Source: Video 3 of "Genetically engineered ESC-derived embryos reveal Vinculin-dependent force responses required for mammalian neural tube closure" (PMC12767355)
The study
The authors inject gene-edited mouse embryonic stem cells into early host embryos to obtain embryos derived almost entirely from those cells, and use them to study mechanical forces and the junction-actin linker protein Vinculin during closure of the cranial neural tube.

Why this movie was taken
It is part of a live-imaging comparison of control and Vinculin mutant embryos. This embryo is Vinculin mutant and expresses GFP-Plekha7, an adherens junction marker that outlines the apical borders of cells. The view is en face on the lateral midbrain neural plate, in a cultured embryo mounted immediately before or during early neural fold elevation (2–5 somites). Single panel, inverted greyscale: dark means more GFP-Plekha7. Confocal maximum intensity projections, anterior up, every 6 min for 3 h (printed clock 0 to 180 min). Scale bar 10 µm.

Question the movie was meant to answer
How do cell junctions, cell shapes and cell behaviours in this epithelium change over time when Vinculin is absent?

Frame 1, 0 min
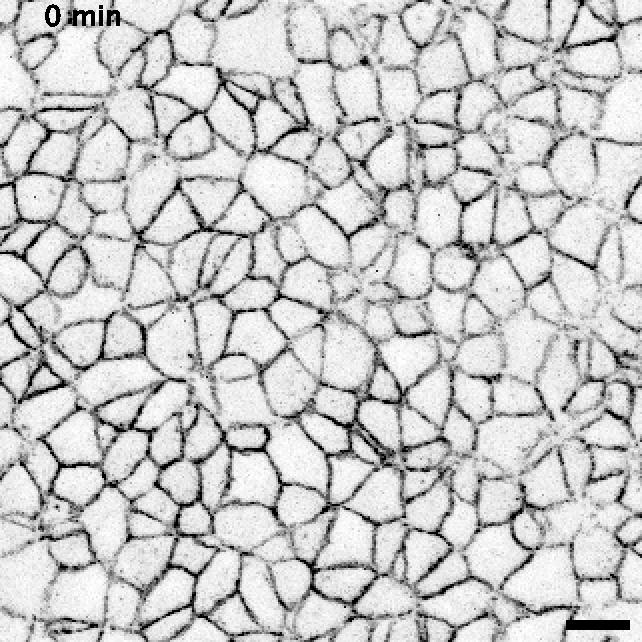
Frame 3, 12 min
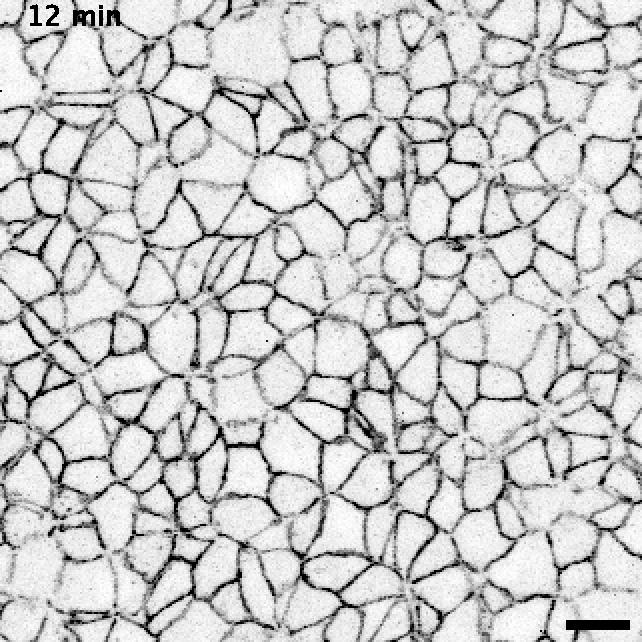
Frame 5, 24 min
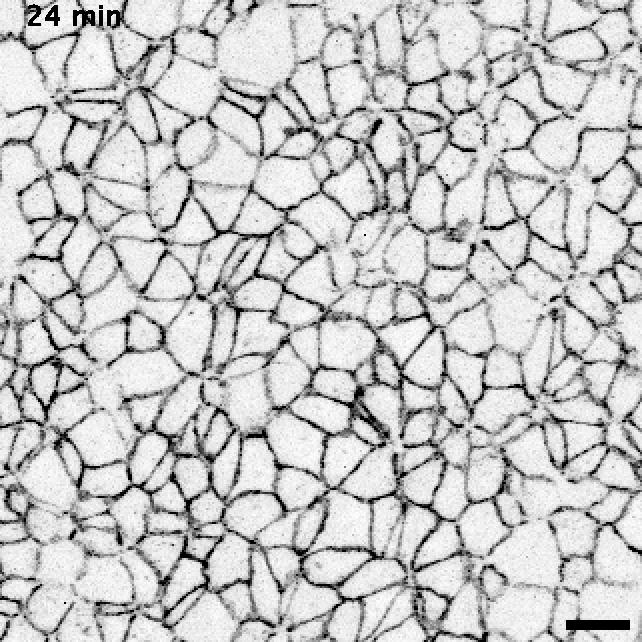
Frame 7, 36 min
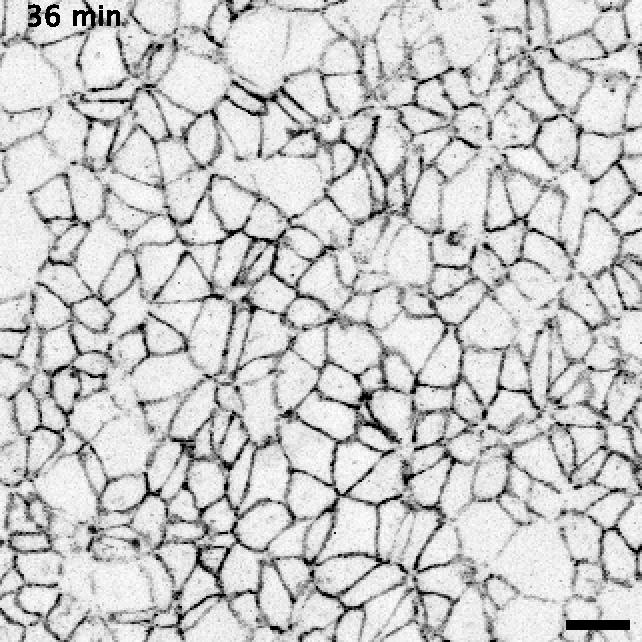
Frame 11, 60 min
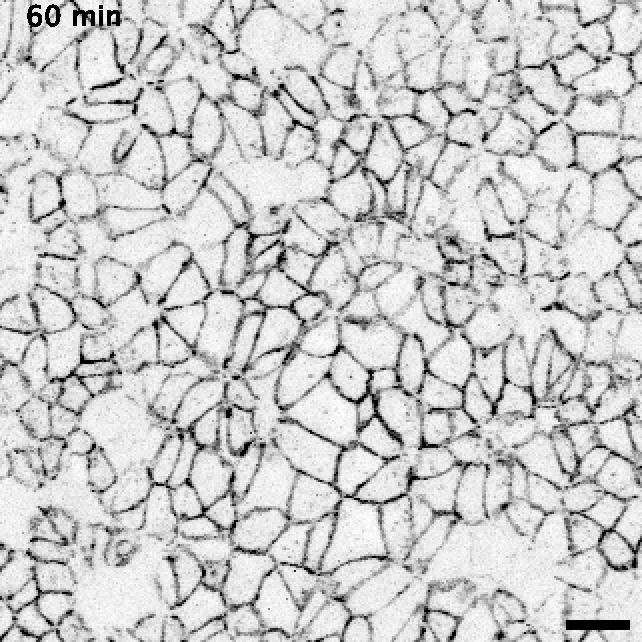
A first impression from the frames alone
A dense many-cell vertex holds for about 84 min, then fails within about 12 min where the posterior expanse opens. Seen: sharp, dark borders converge on one compact X-shaped meeting point from about 0 to 84 min, with no clear resolution into ordinary three-cell vertices. By 90 min the borders reaching it fade, by 96 min they are hard to trace, and the second posterior Plekha7-poor expanse occupies the place. This site does not follow the slow fraying seen at other vertices, because it is dense and sharp until shortly before it goes. Inference: two failure modes may coexist, gradual depletion and abrupt yielding of a stalled, loaded vertex. Vinculin might be needed to resolve or hold high-order vertices.

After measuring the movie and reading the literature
One cell's borders fade; no vertex snaps
In a mouse embryo lacking Vinculin, a four-cell meeting point that looked as if it held and then suddenly broke in fact sat beside one cell whose borders all dimmed over about half an hour, two of them far more than the rest.

What could not be tested comes first. Nothing here measures load, depth or another junction protein; no matched measurement was made in the control or other mutant movie; and my vertex tracker failed its positive control. Everything below concerns one vertex in one movie.

The first reader proposed that a four-cell meeting point in this Vinculin mutant neural plate held for 84 minutes and then snapped within 12, a failure mode distinct from slow fraying. The meeting point is real and stays four-way until about 84 minutes. But its centre paled at 6-18 minutes, recovered, and weakened again after about an hour. The border on its right, between cells A and B, fell from 183 to 54 units between 60 and 96 minutes, about half of it by 78-84 minutes; empty tissue reads about 20. Overall brightness did not change.

Re-tracing seven nearby borders corrected my first reading that one border alone fades. All four traced borders of cell A fell: at 84 minutes its two posterior ones were at 0.46 and 0.48 of their 60-minute value, its other two at 0.73 and 0.77. B's left and right borders were at 0.98. The upper arm, which is not A's, was at 0.83 and later 0.64, so dimming is not confined to A. One of the two most depleted borders does not touch the vertex, which argues against a snap there. A dense piece of the vertex survives at the edge of the patch. Against me, the vertex end of the A-B border dips slightly before its middle, so a slow start at the vertex is not excluded.

The cause is inferred. A may have rounded for division: its borders dim together and its area seems to rise, but I saw no furrow and the area estimate leaks. Loss may instead have spread from existing gaps: a rosette at A's corner is empty in 9 of 9 sampled frames, yet the border nearest it keeps more signal than the one farther away. Local tilt remains possible. I put none above 0.4.

The source paper already reports four-cell gaps (49% against 14%), rosette gaps that expand and merge, and weak contacts around dividing cells; its Figure 7 supplement, now opened, adds slower divisions but no vertex lifetimes. Stalled fourfold vertices and four-cell gaps are known elsewhere. What remains is the time course of a reported defect at one site. The two-failure-modes claim is not supported.

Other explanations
1. Abrupt yielding of a stalled, loaded vertex (first reader). For: four-way to 84 min; disc falls fastest 78-96 min (116 to 41); vertex end of A-B dips early. Against: A-B already at 0.54 by 78 min, A's lower right border, which does not reach the vertex, falls in parallel (0.61, 0.48), and part of the vertex survives. No load data. About 0.08.
2. Gradual start at the vertex, spreading outwards. For: same early dip. Against: parallel fall of a border not touching the vertex. About 0.1.
3. Local tilt or A's contacts leaving focus. For: 4 of 4 A borders and the upper arm dim together; only a projection is supplied. Against: live stacks span 25-55 µm and B's left border keeps 0.88-0.98. About 0.15.
4. Bleaching, drift, repeated frames, scaling: flat statistics, smooth advance. About 0.02.
5. Ordinary neighbour exchange: no new dark border on the right side. Under 0.05.
Mitosis and spread from existing gaps are weighed under best explanation.

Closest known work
Nearest: PMC12767355 (source, opened). Same embryos and marker; gaps at high-order junctions and dividing cells that expand and merge. What is left as new is small: at one site, the time course of loss by border (about 36 min, two borders of one cell most).
PMC11888364 (opened, passages): Drosophila Fimbrin mutants, E-cadherin gaps at 35% of 4-cell junctions against 7%. Same kind of failure, other protein and tissue.
PMC11500814 (opened, passages): vertex model of stalled fourfold vertices, citing 15-40 min persistence in Drosophila; no rupture, no Vinculin.
PMC11744050 (opened, passages): α-catenin phosphorylation in mitosis; summarises Monster et al. 2021, gaps beside rounding MDCK cells when neighbours cannot recruit vinculin. Bears on the mitosis explanation.
PMC6689668 (search abstract only): vinculin-knockout Eph4 sheets.

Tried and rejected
My own first statement, that one border alone fades, was rejected by a check: 4 of 4 traced borders of cell A fall.
Automated vertex tracking: missed the known vertex, returned nothing, then followed it only over frames 1-8. Its counts of ended long tracks followed by a pale area (18/160 main, 11/187 other mutant, 3/181 control) point the expected way but are not used. Sites viewed from it: 2 in control with no pale area, and in the other mutant one beside a growing pale area at (292,321) and one four-way vertex with a persisting gap at (466,501), plus a third at (352,427) already beside a pale area, and one later site in this movie.
Largest-empty-circle measure: large control cells score nearly as high, so used only to locate pale areas.
Watershed area of A: leaks once A-B is lost; not proof of rounding.
Checks show other expanses growing, unmeasured. Search a check gave nothing closer.

